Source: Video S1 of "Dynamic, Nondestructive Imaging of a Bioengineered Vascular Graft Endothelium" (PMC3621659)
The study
The authors build tubular vascular grafts from electrospun PDLLA polymer, seed the inner (lumen) surface with human dermal microvascular endothelial cells that stably express GFP, and image them through the graft wall in a bioreactor with a fiber optic based (FOB) system.

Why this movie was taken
To try repeated automated imaging of one region of an intact, full-vessel graft, rather than daily imaging. Top panel: FOB image of the lumen, 500 x 250 µm; green is GFP in the endothelial cells. It is a fluorescence intensity map, made by raster-scanning a 473 nm laser spot over the lumen and recording the emitted light through the wall, not a direct camera view. Bottom panel: area of cell coverage (%) measured from each image, plotted against time in hours. Images are 2 h apart; the caption says a 3-day period, and the printed clock runs from 2 to 80 hr. No drug treatment is mentioned; the lumen fiber diameter of this graft is not stated. No scale bar.

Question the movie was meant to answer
How do the distribution of the cells and the area they cover on the lumen behave over time?

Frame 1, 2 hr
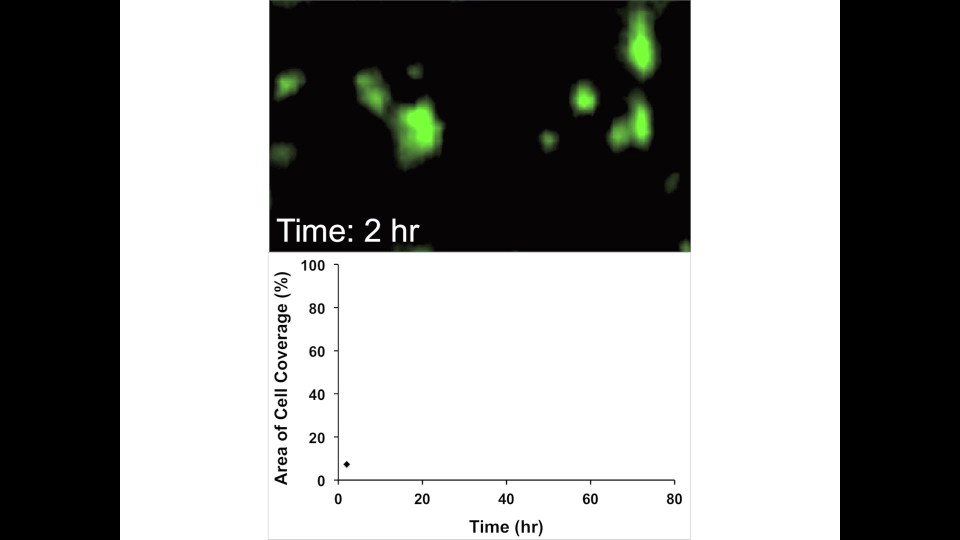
The lumen of this graft is a bare scaffold of electrospun PDLLA fibers on which human dermal microvascular endothelial cells are meant to build a new endothelium. In a healthy vessel these cells form a single flat sheet, joined by VE-cadherin junctions, that controls permeability and keeps blood from clotting on the wall. In general, seeded cells get there by gripping adsorbed matrix proteins through integrins, spreading, crawling and dividing until neighbours meet. The movie asks how far one patch of lumen progresses along that path.

At 2 hr the endothelium is far from a sheet: GFP-expressing cells occupy only about 7% of the area, as roughly a dozen separate islands with wide bare polymer between them. The smallest islands, some 20–30 µm across, are probably single, compact cells that have spread little. The larger ones, up to about 80 µm, are probably several cells touching or piled together, perhaps seeded as clumps. Their brighter centres fit thicker or overlapping cytoplasm, though GFP expression also varies between cells. Scattering in the wall blurs cell borders and could hide thin lamellipodia, so true coverage may be somewhat higher. One frame cannot show whether these cells are moving or dividing.

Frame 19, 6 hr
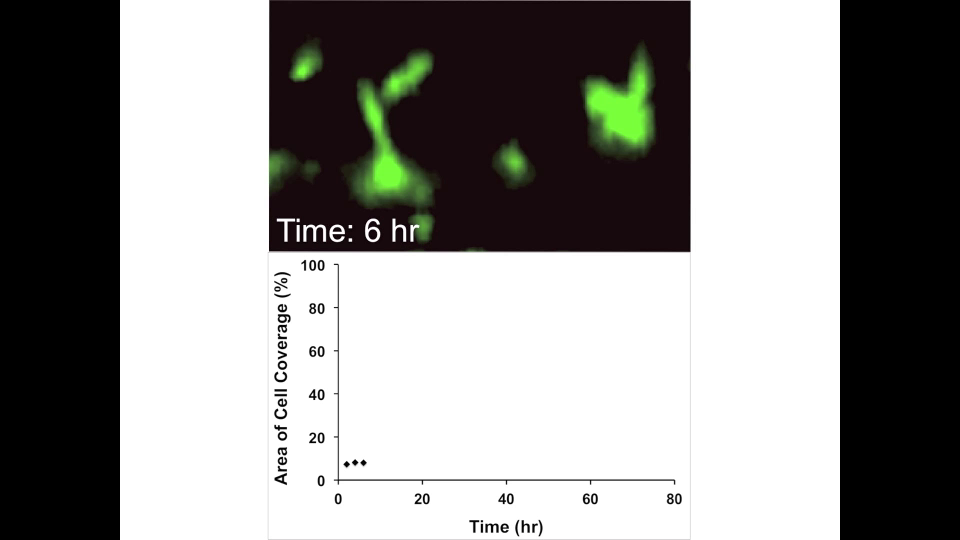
The endothelial cells are crawling and regrouping rather than filling the lumen: coverage only edges from about 7% to 8%, while almost every island changes shape or place. Neighbouring islands move in different directions, so graft drift cannot explain it. One isolated cell, if it is the same cell in each scan, travels roughly 30–35 µm per 2 h, a plausible crawling speed for endothelium.

On one side, separate islands converge: two join first, then a lone cell elongates toward them and the group becomes one compact mass. VE-cadherin contacts probably help hold such groups together, though chance encounters could bring them together. The other large cluster stretches out, with a slender process leading to a broad, dim skirt, probably thin lamella spreading over the fibers. An elongated cell now lies apart from its upper end, supporting the earlier idea that the big islands hold several cells. Division cannot be resolved at this interval.

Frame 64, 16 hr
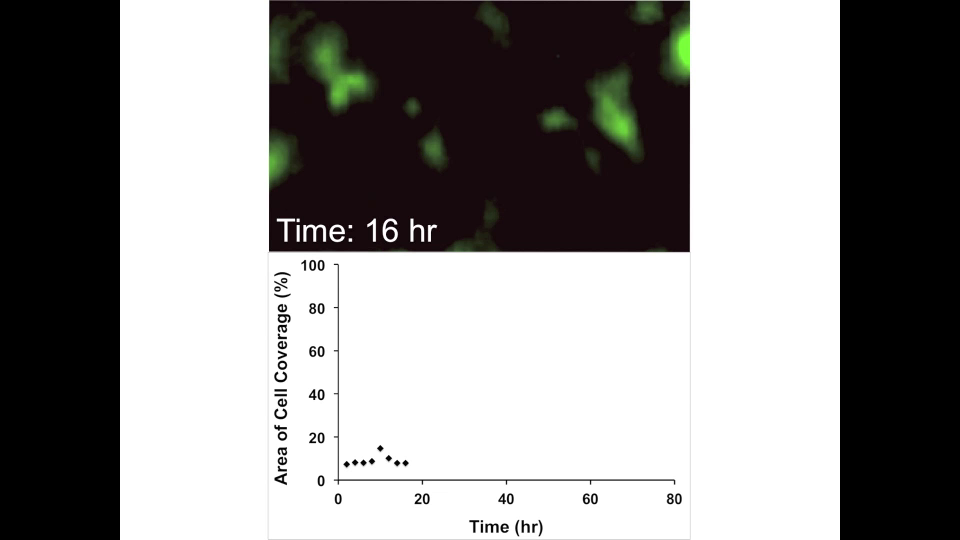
The endothelial cells scatter and partly regroup over this interval, and the patch is no nearer to a sheet. Plotted coverage jumps to about 15% at 10 hr and is back near 8% by 14–16 hr, but the GFP-lit area in the scans grows by only about a tenth between 8 and 10 hr. The peak is therefore not a visible gain of cells and may come from how that scan was thresholded.

The compact mass formed earlier does not last. It loosens into lobes by 8 hr, cells pull away by 10 hr, and at 12 hr thin strands link three bodies. By 14 hr one strand has parted and its cell stands alone, while the other two bodies have come together; by 16 hr they appear to form one elongated mass. Contacts thus both fail and persist, so VE-cadherin adhesion remains possible for some of them, though chance meetings would look the same.

The stalked cluster also splits, and its broad, dim lower part drifts out toward the edge of the patch. The lit area does fall by a third to a half between 10 and 16 hr. Cells leaving the field, including the brightest group, probably contribute, so the fall need not mean death or detachment. Remaining cells look dimmer, perhaps because they have flattened, but bleaching or focus could also dim them and lower the measured area.

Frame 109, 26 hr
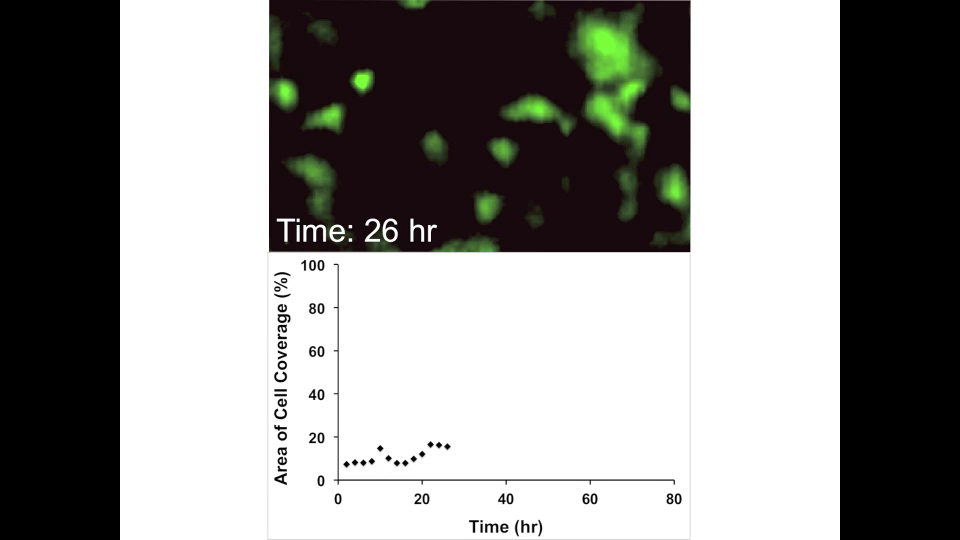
Coverage doubles from about 8% at 16 hr to 16–17% at 22 hr, then holds near 16%, mainly because endothelial cells crawl into the patch. The bright group last seen at its edge, or neighbours of it, enters from 18 hr and moves inward by 24 hr. This supports cell traffic across the border, rather than death, as the cause of the earlier dip. Remaining cells also brighten again, so permanent bleaching now explains their dimming poorly; focus or changing cell thickness fits better.

Gathering and scattering run side by side. The incoming cells form a large cluster that by 26 hr stretches into a chain of linked cells, while a neighbour that nearly touched it at 24 hr stands apart. On the opposite side, the other cluster breaks into separate, elongated cells. Contacts therefore still look temporary. Small, compact cells are more numerous; division may contribute, but dispersal and immigration could account for them. Most polymer remains bare.

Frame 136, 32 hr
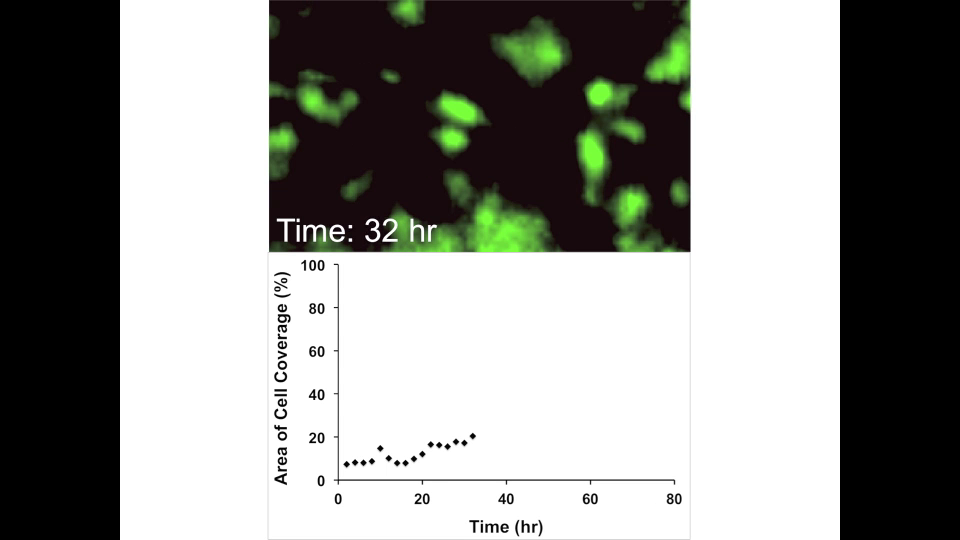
The endothelial cells keep dispersing within the patch while new covered area appears along one edge, lifting coverage from about 16% to 20%, the highest so far. Most of the last step comes from a broad, mottled mass at that border. It grows from a faint patch at 28 hr to a wide, brighter area at 32 hr. Cells arriving from outside and spreading probably contribute, but the early patch brightens inside the field, so thickening or better focus may also add.

The chain comes apart again. Its large upper body crawls off roughly 85 µm and takes an angular, spread outline. The rest condenses into two bright lobes by 30 hr, which are nearly separate at 32 hr. Two bodies were already discernible at 28 hr, so parting neighbours explain this better than division.

In mid-patch, two cells draw together and then travel side by side for about 4 h, while a nearby cell moves the opposite way. Some contacts may therefore last longer than I implied, though junctions cannot be seen.

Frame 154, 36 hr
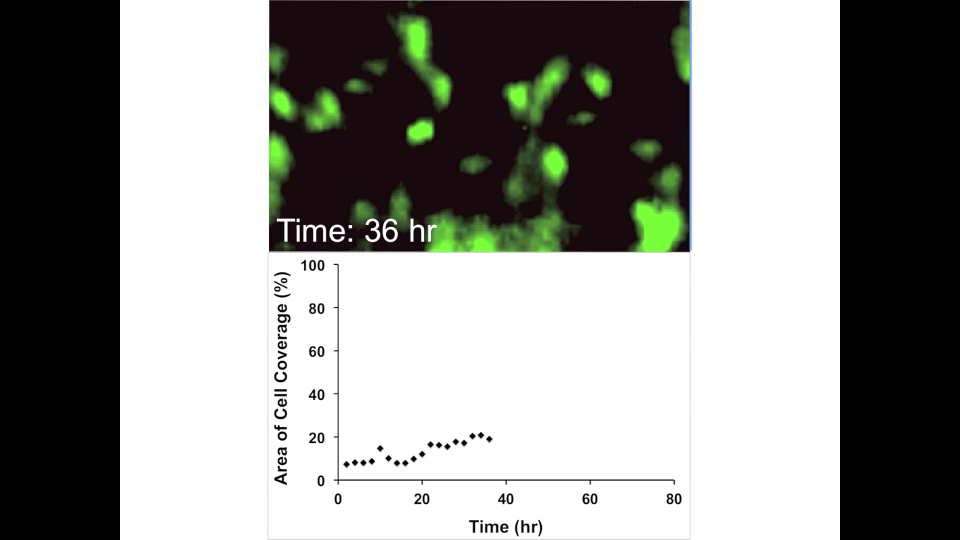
The endothelial cells keep swapping neighbours, and coverage levels off near 20% (about 20, 21, then 19%), so crawling is redistributing cells without closing the gaps. The mid-patch pair has separated by 34 hr. By 36 hr one partner, or a cell that replaced it, is linked to a cell that came in from the upper border, while the other sits alone. Even that longer contact was therefore temporary. The two bright lobes of the old chain also part completely.

The large angular body contracts and by 36 hr resolves into a compact cell beside an elongated one. It probably held two overlapping cells, though division between scans is possible.

The mottled mass at the lower border spreads sideways and becomes patchier, and dim, thin extensions now join it to cells farther inside. These may be stretched lamellae forming tentative bridges. A nearby border group grows much brighter and denser, probably through arrivals and piling up, which adds fluorescence faster than covered area.

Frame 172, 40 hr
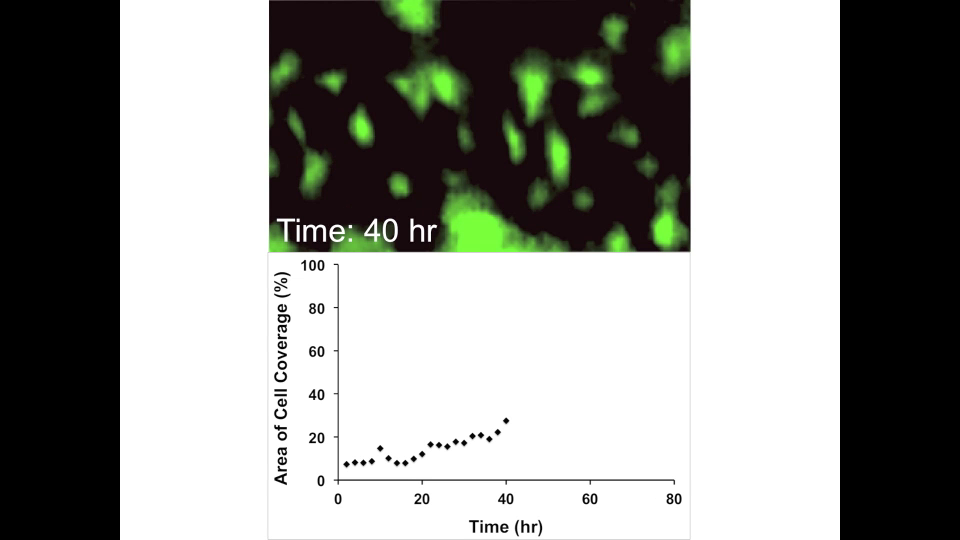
The endothelial cells briefly string themselves across the patch and then let go, while plotted coverage rises from about 19% to 22% and then 27%. At 38 hr a chain of cells reaches from the upper border to the lower mass. By 40 hr it has broken into an upper border group, an angular cluster and a small, dim cell. The tentative bridges of 36 hr also fail: the dim mid-patch material becomes part of an elongated group at 38 hr, clear of the border mass, and that group splits into separate spindle-shaped cells.

Several of these spindles point roughly the same way, across the short axis of the field. Guidance by the polymer fibers is one possible cause, but neither fiber direction nor flow is shown.

The lower mass first narrows, then becomes a bright, broad dome, probably through cells gathering and overlapping. The GFP-lit area in the scans grows by more than a quarter to 38 hr, as stretched cells span the gaps, then shrinks by about a tenth by 40 hr as the chains break. The final jump in the plot is therefore not a visible gain of covered lumen and may come from thresholding. Division remains unresolved.

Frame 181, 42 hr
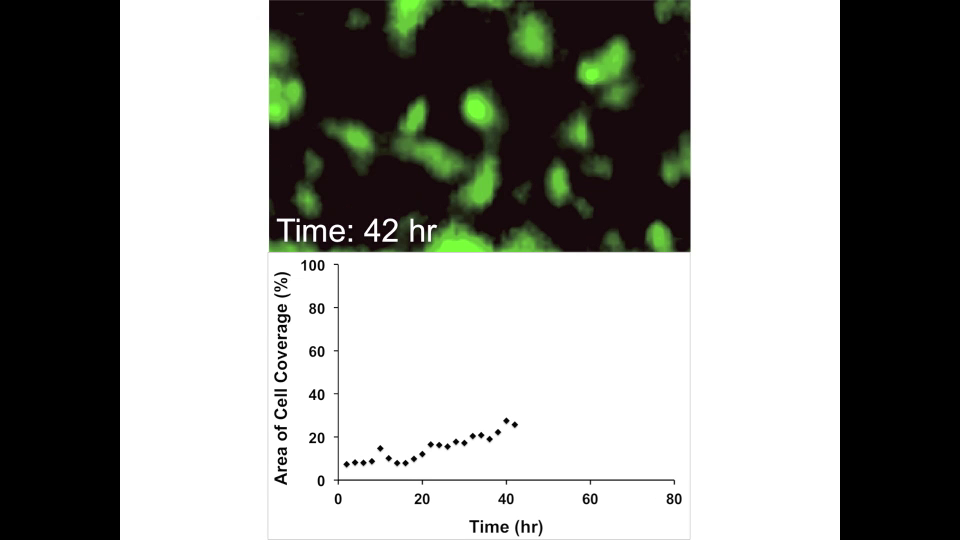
The endothelial cells reorganise again without gaining ground: coverage slips from about 27% to 26%, too small a change to call a loss. The lower dome shrinks back toward the border, leaving a lower mound with a second one beside it. Its cells have probably crawled outward or inward, so the piling up seen at 40 hr was also temporary.

In mid-patch the angular cluster is gone. Nearby, a bright, rounded cell is joined by a thin, dim stalk to an elongated cell, close to another stretched cell and almost reaching the lower mass. These could be former cluster members or nearby spindles; 2 h gaps leave their identities uncertain. The stretched cells now point in different directions, which weakens my suggestion that fibers guide them.

Elsewhere, a lone cell appears to join a pair near the upper border, and a compact three-lobed group gathers at one side. Local contacts keep forming, but wide bare gaps remain.

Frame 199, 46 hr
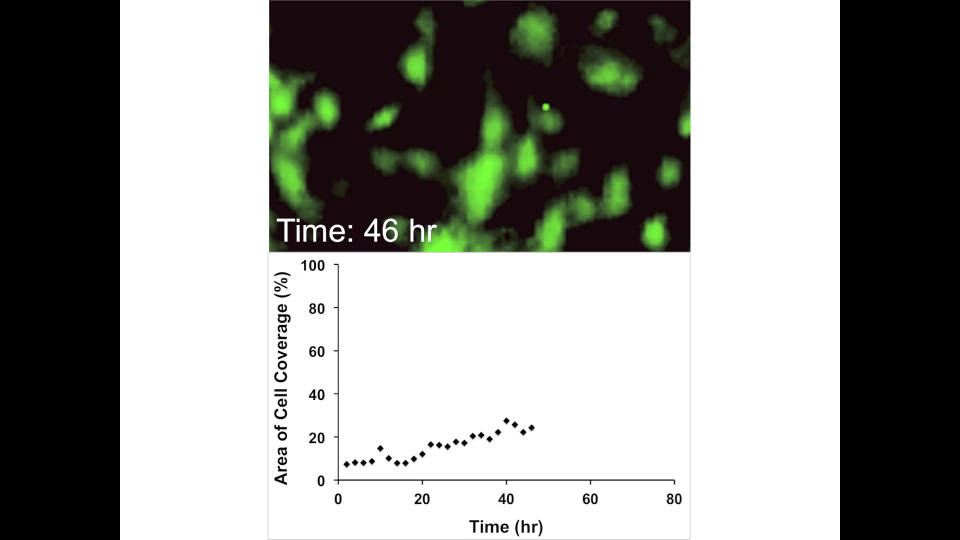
The endothelial cells are making more contacts without covering much more of the graft. Plotted coverage falls from about 26% to 22% at 44 hr, then recovers to about 24%, but the GFP-lit area in the scans shows no such dip and only edges upward, so real loss of cells is unlikely. Crawling can link cells without adding area, and connectivity and coverage need not rise together.

By 44 hr the stretched mid-patch cells meet each other and connect to the lower border mass. One arm then comes loose, leaving two small, dim cells by 46 hr. The stalked pair does the opposite: its upper cell elongates and closes up against its partner, forming a tapered column roughly 150–180 µm long including its faint tip, probably several cells. If these are the same cells, their contact has lasted 4 h and tightened, perhaps through cadherin adhesion and contraction, though junctions are not visible.

At one side border, separate groups join into a long, curved band by 46 hr, with help from crawling or spreading cells. Wide bare gaps persist, so this remains a shifting network rather than a sheet.

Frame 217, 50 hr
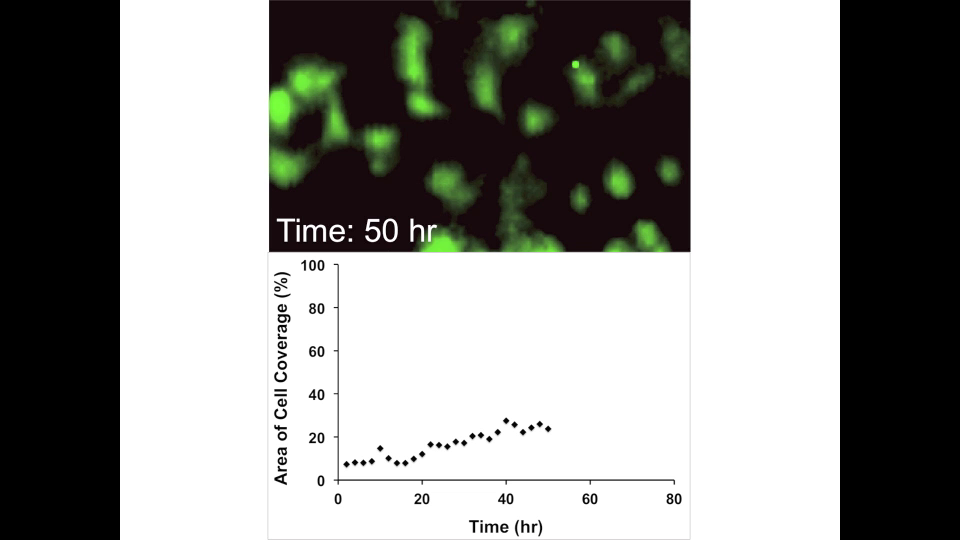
The endothelial cells take apart the structures they had just built, while plotted coverage goes from about 24% to 26% and back to about 24%. The mid-patch column fails first: by 48 hr a teardrop-shaped cell stands apart above it, and the lower part has become a broad, bright mass about 120 µm wide. That mass is gone by 50 hr, leaving a separate cell group and a dim, ragged column rising from the lower border. Its cells probably crawled apart and thinned, but some may have detached. The tightening I credited to cadherin adhesion at 46 hr therefore did not stabilise the group.

Elsewhere contacts form at a similar pace. The teardrop cell meets the upper border group, and a small cell, possibly the earlier lone spindle, joins the neighbouring column. The side band breaks, then its upper group sends an elongated cell toward a mid-patch pair, nearly touching it. On the opposite side, a compact cluster opens into a loose arc around bare polymer.

These local gains do not offset the lost mass: the GFP-lit area grows by about a quarter to 48 hr, then falls by roughly a third by 50 hr, a far larger swing than the plot shows. A compact cell that stays in place also dims by about a quarter, so a fainter scan explains part of that fall.

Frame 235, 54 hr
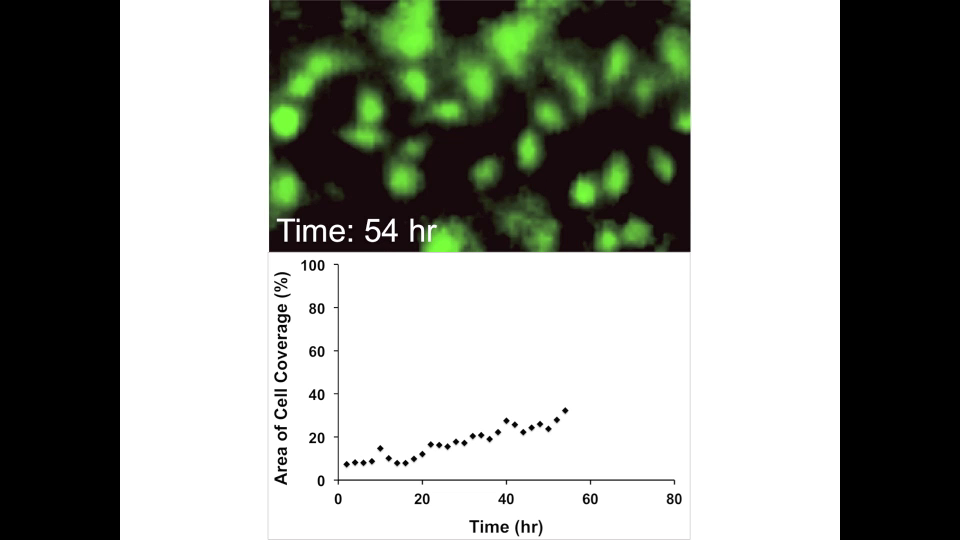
The endothelial cells move past the plateau I described at 50 hr: coverage rises from about 24% to 28% and then 32%, the highest so far. The gain is concentrated along the upper side of the patch. Two groups there broaden and brighten by 52 hr, and by 54 hr dim signal joins them to neighbouring cells in a nearly continuous band. Cells probably arrive across that border and spread thin lamellae between the thicker cell bodies, though scattered light or a focus change could add to this haze.

Elsewhere contacts remain short-lived. Below the upper group of the old side band, cells from that band and the mid-patch pair, or their neighbours, line up by 52 hr as a chain of about four bodies reaching into mid-patch. By 54 hr it has broken into two small groups. The dim column at the lower border thins, then becomes a low, diffuse patch, consistent with retraction and respreading. More compact bodies are now visible; division may contribute, but immigration and dispersal could also explain them.

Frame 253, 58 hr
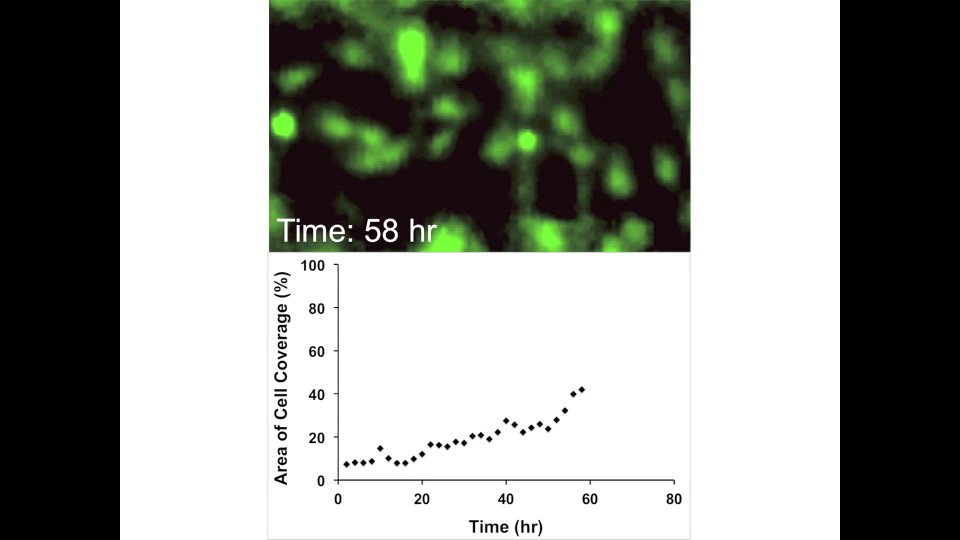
The endothelial cells shift from scattered islands toward an open mesh, but they gain less ground than the plot suggests. Plotted coverage jumps from about 32% to 40% by 56 hr, then slows to about 42%. In the scans the GFP-lit area grows only slightly by 56 hr and slips back by 58 hr, when even a compact cell that stays in place looks dimmer. Broad, dim signal increasingly joins the bright cell bodies, and by 58 hr the upper group that fed the central strand has dispersed. Flattening lamellae, as I proposed at 54 hr, may supply that dim signal, but haze or a focus change would look the same and could inflate the plotted rise.

At 56 hr a dim strand runs from the upper group through mid-patch toward the lower border. It is still there at 58 hr and reaches a brighter border mass, while a second strand beside it helps enclose an oval bare gap. Cells on the opposite side gather into a chain about 100 µm long.

A small, bright, round body, about 20 µm wide, now sits on the strand where an elongated cell lay at 56 hr. It may be that cell rounding for mitosis, but a dying, detaching or overlying cell would look similar.

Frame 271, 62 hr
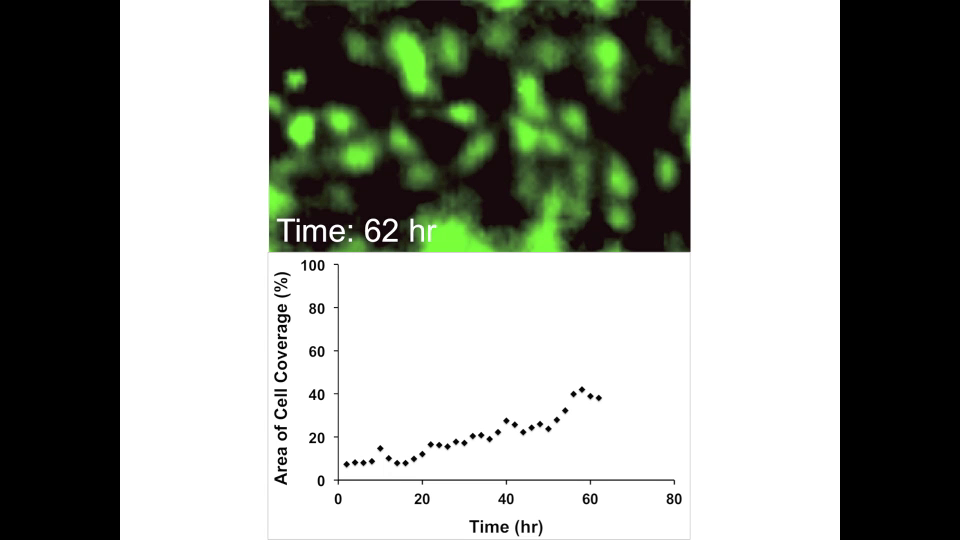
The endothelial cells keep an open mesh but gain no ground: coverage slips from about 42% to 39% at 60 hr and 38% at 62 hr. By 60 hr much of the dim signal between the upper cells is gone while cell bodies look brighter and sharper. Cells may have retracted lamellae, but this weakens my spreading explanation at 58 hr, since a focus change would do the same.

The round body remains on the strand at 60 hr, then a wedge-shaped cluster with several lobes takes its place. It may have respread, divided or been joined by neighbours. If it is the same cell, rounding across two scans is long for mitosis, usually about an hour.

Below it, dim material fills much of the oval gap by 62 hr and meets a rising lower mass, probably through spreading from both sides. The side chain condenses into a crescent, then gives way to compact cells; some, with neighbours, loosely ring a new bare gap. Links thus keep shifting.

